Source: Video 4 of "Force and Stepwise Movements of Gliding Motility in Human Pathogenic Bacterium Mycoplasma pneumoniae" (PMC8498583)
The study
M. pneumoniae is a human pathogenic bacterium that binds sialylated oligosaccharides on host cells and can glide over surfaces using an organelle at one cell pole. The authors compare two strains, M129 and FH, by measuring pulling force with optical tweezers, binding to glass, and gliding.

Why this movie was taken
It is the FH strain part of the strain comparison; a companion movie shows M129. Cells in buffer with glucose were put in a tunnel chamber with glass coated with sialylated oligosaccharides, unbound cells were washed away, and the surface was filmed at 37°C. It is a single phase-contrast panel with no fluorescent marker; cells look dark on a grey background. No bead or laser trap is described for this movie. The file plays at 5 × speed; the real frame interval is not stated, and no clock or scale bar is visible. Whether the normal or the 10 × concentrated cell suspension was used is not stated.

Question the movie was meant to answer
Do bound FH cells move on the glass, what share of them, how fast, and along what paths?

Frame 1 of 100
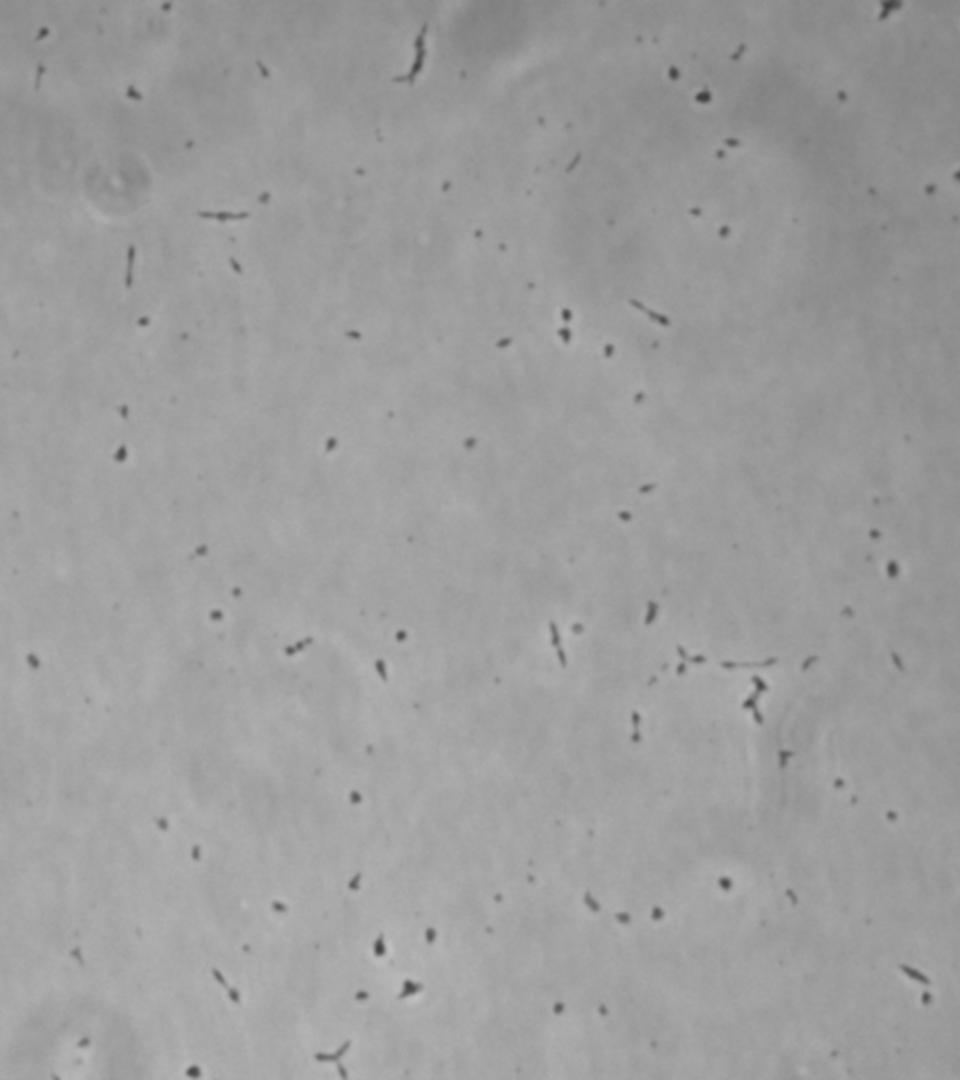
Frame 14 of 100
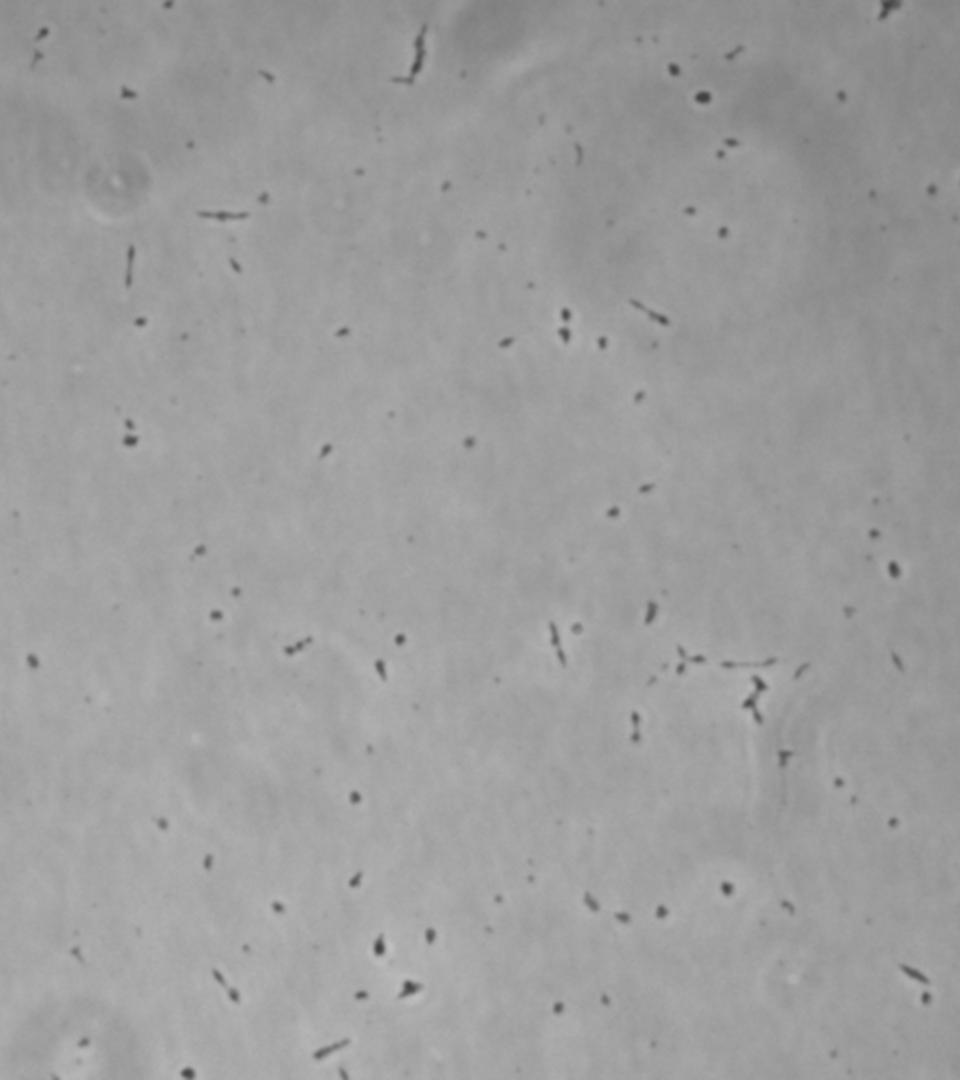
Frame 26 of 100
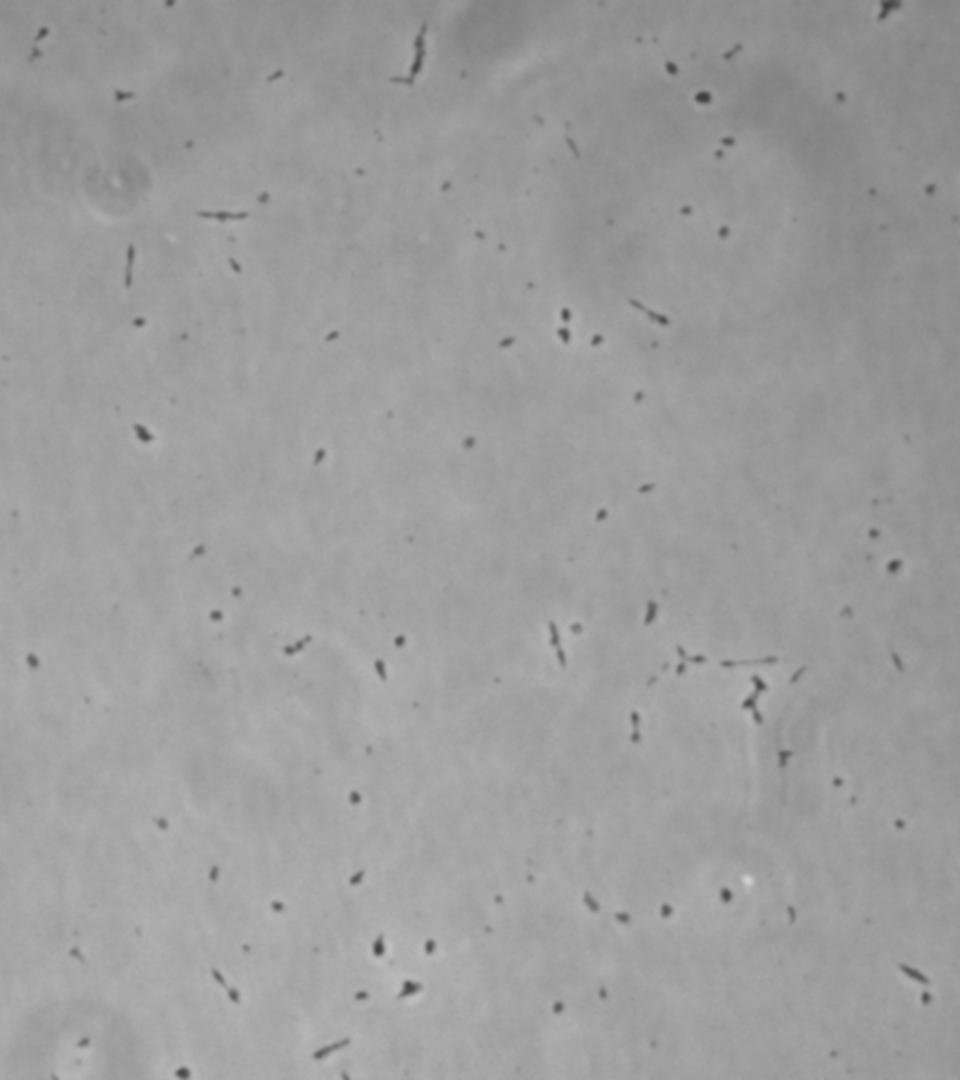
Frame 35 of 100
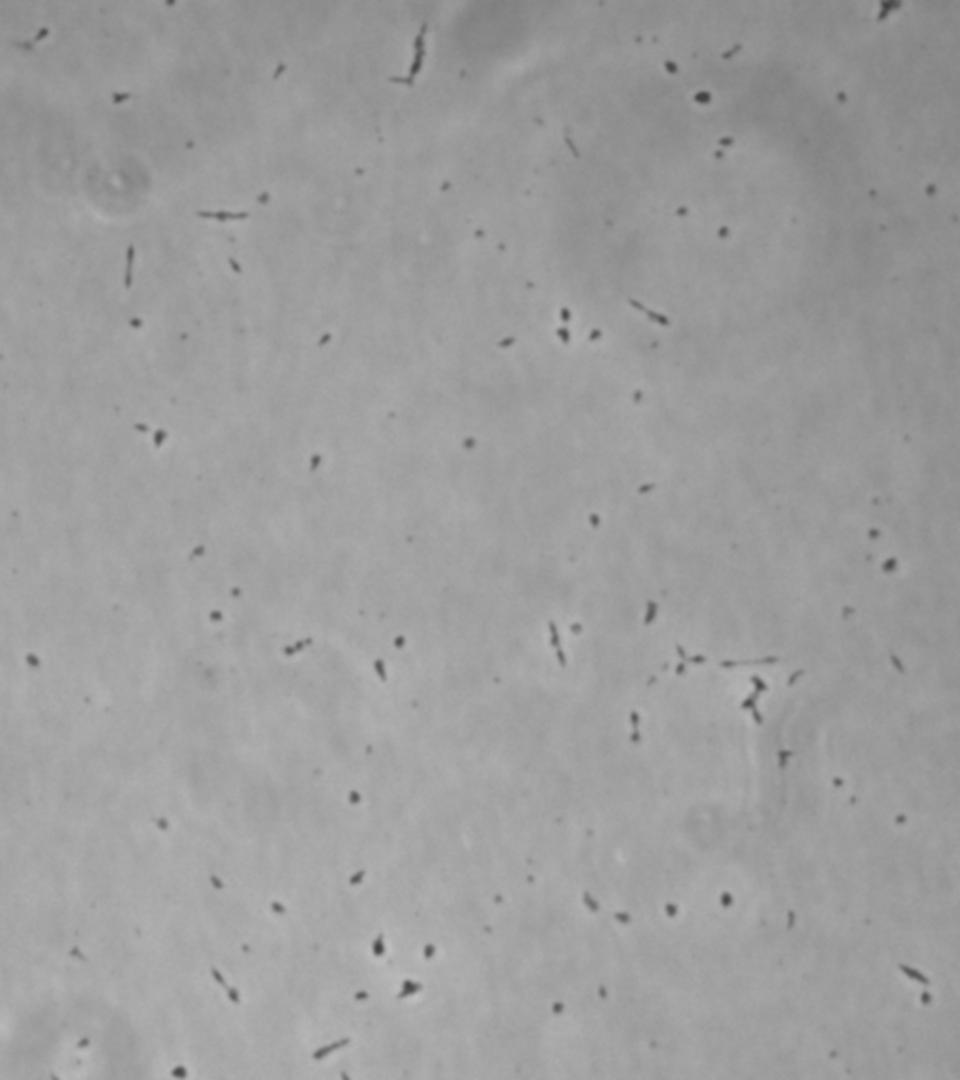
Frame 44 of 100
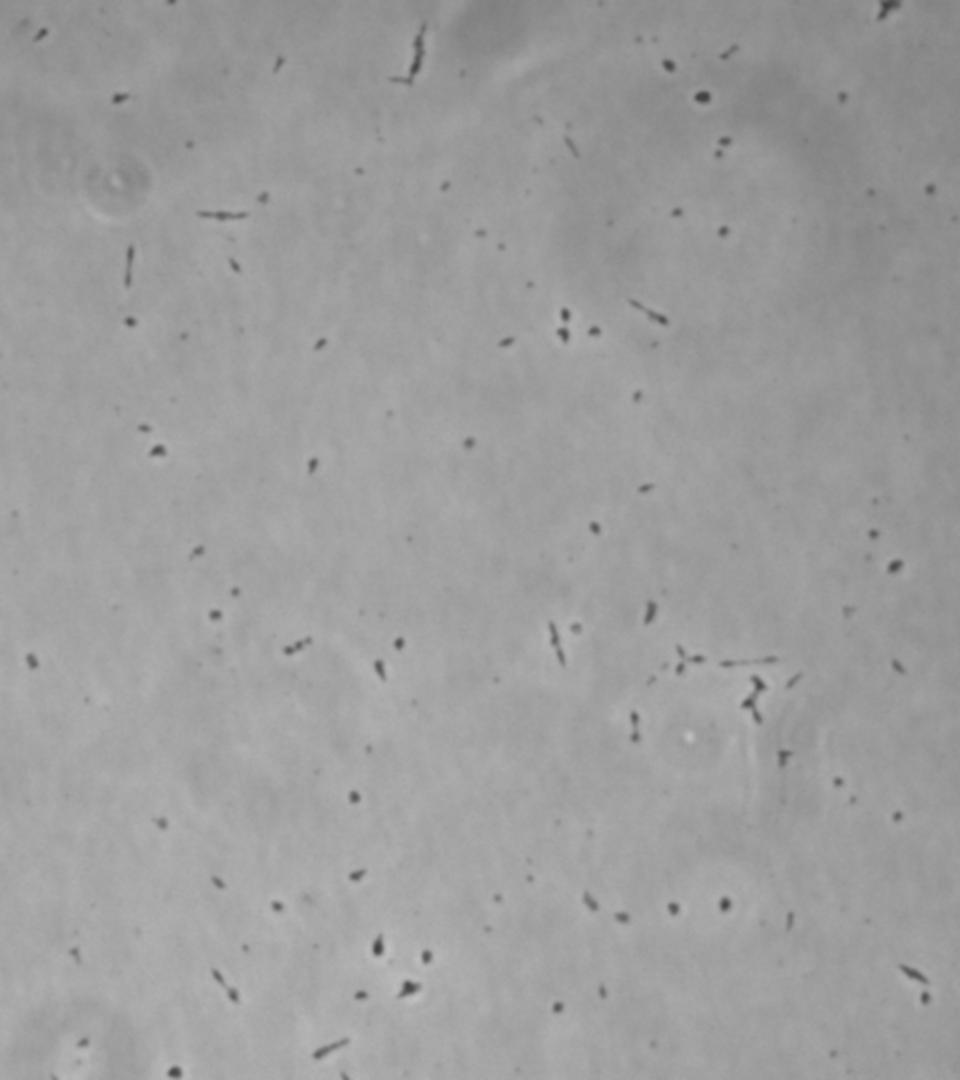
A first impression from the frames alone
A joined pair holds still for about 46 frames, snaps, and both halves then move outward independently. Seen: the rod stays in place with a thin middle until about frame 46 and is two short cells by frame 49. The pieces part further; the one near the three-armed group moves first, the other sets off only after about frame 71 and arches. Recoil would not pause and restart, so each half probably has its own motor and the rod was probably a stalled tug-of-war. Gliding-aided separation of daughters is already proposed for this species. The less familiar part is that the thread may act as a natural force gauge: it resisted two opposed motors for a long time and then failed. That the halves are daughters is inference.

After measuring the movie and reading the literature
Joined bacteria creep, snap apart, then glide away
In one pair of gliding bacteria joined by a thin thread, the link stretched slightly over 46 frames and then broke between two frames, after which both cells moved apart, as expected if each had been pulling against the other.

Three decisive tests cannot be run here: there is no organelle label, no record of how the pair formed, and no non-gliding control. So motors on both halves, sisterhood and thread tension are inferred from movement.

Mycoplasma pneumoniae lacks a cell wall and glides toward an organelle at one pole. In the FH movie, one pair of bodies joined by a faint thread breaks. The bridge weakens over frames 37-46 and is gone at frame 47, without splice or field jump. The first reader called the pair still; it was nearly so, but its bodies moved 2.0 px apart beforehand, more than any of five linked controls (at most 0.56 px).

After the break both outer tips go outward within three frames. The left continues until it meets the neighbouring group. The right moves about 5 px, creeps, and at frame 73 sets off on a curve, turning by about 70 degrees. The claim that it waited until frame 71 is wrong. Late, curved travel by both halves is gliding rather than recoil, although the first pixels may be recoil. Since gliding is organelle-first, two outward motors held near stall is the simplest reading of this one pair.

How general is it? In FH this is the only pair break; one arm also left a three-armed group, and the bent remainder straightened within a frame. In M129, 3 of 12 detected splits are thin-linked pairs that stretched and snapped, and only 1 of the 3 had a long link. In that pair the upper body was drawn about 8 px toward its partner before the break and reversed at it, so the link was loaded. But the reversal slowed and ended near its starting place while the lower body travelled on. This suits one strong motor plus recoil or a weak motor, and does not repeat two independent gliders. Other M129 splits are cells that had just met, so being joined does not prove sisterhood. At least 6 links in FH and 7 in M129 lasted the movie, so breaking is not the usual fate within this time.

The thread is not a usable force gauge yet: FH stall force is 19.7 pN, but adhesion shares the load and contrast is uncalibrated.

The source paper does not report the event in the parts read, and Figs 1, 3 and 5 and the supplement do not show it. Motility as the main aid to cytokinesis is already in print; the 2006 source was not read. What is left is one well-timed FH example and a partial M129 repeat. Organelle labelling of joined pairs and gliding-deficient cells would decide the mechanism.

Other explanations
1. One pulling half, the other anchored or weakly pulling (20% for the FH pair; at least as good as two motors for the M129 frame-86 pair). Against in FH: both halves later glide outward and the right one turns.
2. Unrelated cells or an aggregate stuck end to end, not daughters (40%; can be true together with the tug-of-war). For: several M129 splits are cells that met during the movie and then parted (e.g. frames 61 and 91). Against: like-sized bodies, symmetric thread. Untestable here because the FH pair is joined at frame 1.
3. Elastic recoil alone (under 5% for the whole FH movement; likely contributes to the first few frames).
4. Thread cut by division machinery or random membrane failure, gliding only separating the halves (25%). Not separable without perturbation; the slow stretch argues mildly against.
5. Flow or the floating particle (under 5%): particle about 60 px or more away at the break; fixed cells did not jump.
6. Splice, focus or drift artefact (under 2%): checks.

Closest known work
Nearest opened: PMC8475190 (passages), M. genitalium division genes; cites Hasselbring et al. 2006 for motility as seemingly the primary force facilitating cytokinesis in M. pneumoniae. Same: gliding separates cells. Differs: no timed stretch and rupture in the passages read.
PMC2759538 (passages): slower gliding probably delays daughter separation in M. genitalium; M. pneumoniae cells stop when the organelle duplicates, then the old organelle resumes and delivers the new one to the opposite pole. Same: opposed organelles, motility-aided separation. Differs: no timed break in the passages read.
PMC4923136 (passages): gliding is always toward the organelle.
PMC4937208 (abstract opening only): optical-trap detachment of M. mobile from glass, not from another cell.
Left as new: the frame-by-frame record of one FH pair stretching, breaking and separating, with a partial M129 repeat. Hasselbring 2006 itself was not found or read and may already show this.

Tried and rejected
A connected-component split detector missed the target break because its threshold exceeded the thread contrast; its counts were discarded. The bridge detector that replaced it found the target but missed the three-arm release, and 9 of its 12 M129 hits are not clean thin-linked pair breaks, so no strain rate is given. My earlier description of the M129 frame-86 pair as stationary was wrong: its bodies separated from 15.1 to 21.2 px over frames 26-86 and both drifted the same way. Conversion to seconds and micrometres was not attempted, as pixel size and frame interval are not stated. Matching Fig 5C by eye failed. One arm core lay at the image edge and could not be tracked.

